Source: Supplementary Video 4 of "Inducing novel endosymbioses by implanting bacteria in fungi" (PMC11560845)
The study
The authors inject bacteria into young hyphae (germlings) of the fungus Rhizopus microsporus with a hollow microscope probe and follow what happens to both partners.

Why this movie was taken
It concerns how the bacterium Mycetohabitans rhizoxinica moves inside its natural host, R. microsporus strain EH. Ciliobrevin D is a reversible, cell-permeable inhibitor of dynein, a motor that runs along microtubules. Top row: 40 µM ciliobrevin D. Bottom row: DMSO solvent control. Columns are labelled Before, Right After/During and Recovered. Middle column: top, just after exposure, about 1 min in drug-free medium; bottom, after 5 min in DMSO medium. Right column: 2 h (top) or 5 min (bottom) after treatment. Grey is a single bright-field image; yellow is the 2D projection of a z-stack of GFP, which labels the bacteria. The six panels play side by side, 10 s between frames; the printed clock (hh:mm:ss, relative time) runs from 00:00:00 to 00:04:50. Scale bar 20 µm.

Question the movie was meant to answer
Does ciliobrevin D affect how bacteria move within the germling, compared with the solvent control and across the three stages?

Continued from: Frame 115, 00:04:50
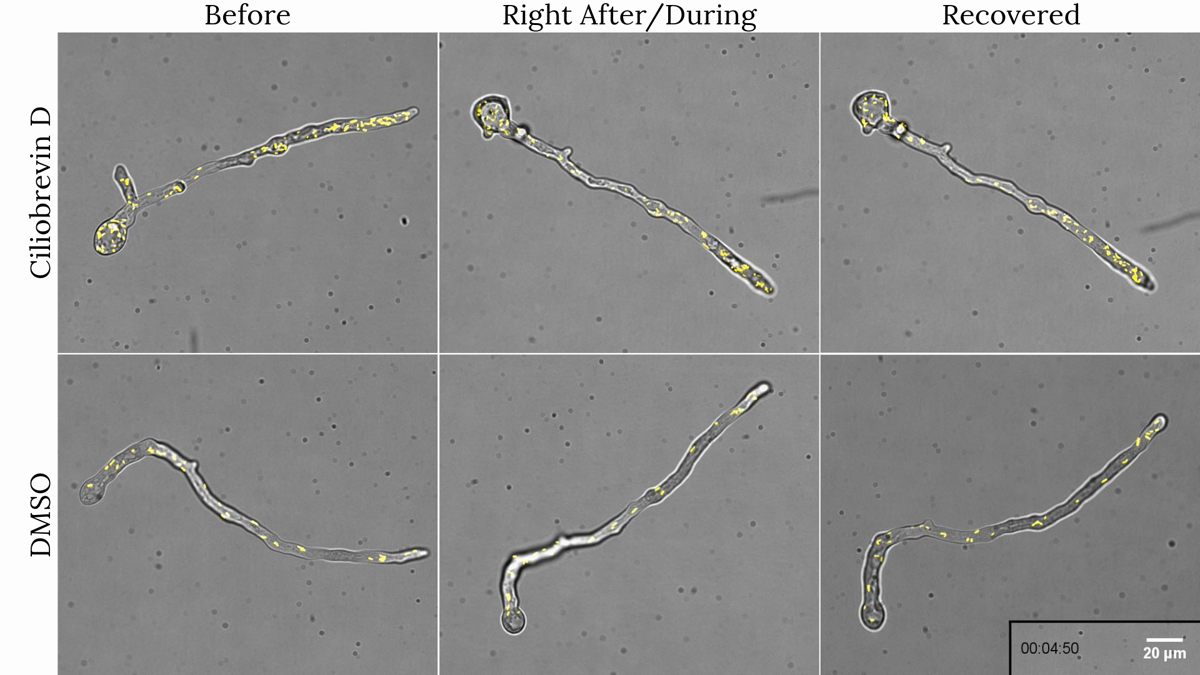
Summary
M. rhizoxinica* moves through the germling's cytoplasm singly, pausing, reversing and sometimes running, while neighbours stay put. This fits intermittent transport by opposing motors, perhaps dynein and kinesin, better than bulk streaming; neither motor is imaged. All four drug-free or solvent stages except recovered ciliobrevin show runs near 1 µm/s. In the untreated DMSO germling, a rod runs about 25 µm spore-ward between 00:03:40 and 00:04:10. Before drug, one runs about 15 µm spore-ward from 00:04:00 to 00:04:20. During DMSO, a rod goes 17 µm tipward by 00:00:30 and returns by 00:01:30, and two others run tipward after 00:04:20. In recovered DMSO, a rod runs about 25 µm tipward from 00:02:00 to 00:02:30. Just after ciliobrevin, the bacteria barely move: even jostling nearly stops, apart from a passive slip of cytoplasm at 00:02:40. After washout, jostling returns and one rod runs about 13 µm spore-ward from 00:03:00 to 00:03:40.

The ciliobrevin stages are probably one germling rolled over, because its length and the spacing of its outgrowths match.

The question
Yes, within this one germling ciliobrevin D strongly suppresses bacterial movement. Over 60 s, bacterial positions overlap by 52% before, 86% just after and 67% after recovery, where about 20% is expected by chance. The DMSO stages show no such loss (33%, 39%, 39%), so solvent and handling do not explain it. Recovery is real but partial, and weakest in the tip-side crowd. The arrest affects both directions and local jostling, so it does not single out spore-ward dynein transport. In neurons too, ciliobrevin D impairs transport both ways [PMC4491617]; a wider effect on the cytoplasm is also possible. With one germling per treatment and 10 s sampling, the movie supports dynein involvement without proving it.

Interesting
1. Just after drug, large clear oval bodies, probably vacuoles, fill parts of the tube; they are not evident before or after recovery. Between 00:02:30 and 00:02:40 several shift 1 to 2 µm spore-ward together with nearby bacteria, and the round one beside the tip-side crowd turns granular and loses its outline by 00:03:40. Nearby debris stays equally sharp, so refocusing is unlikely. The drug may stress the host and change its vacuoles while stopping bacterial transport. Confidence is moderate for the shift, low for its cause. Test with a vacuole dye and bacterial tracking in the same cells.

2. The untreated DMSO germling's tip advances about 5 µm by 00:04:50; the other panels show little or no clear extension. Handling, solvent or age may slow growth, and growth might influence bacterial transport. The advance is fairly certain, its meaning is not. Test by measuring growth and bacterial speed in many germlings, including unhandled ones.

3. Bacteria in the untreated ciliobrevin-series spore form a rim around a clear centre at 00:02:20, but are spread more widely across it at 00:00:00 and 00:03:40. A moving vacuole may displace them. Confidence is low, because focus drift could mimic part of this. Test with three-dimensional imaging of stained vacuoles.

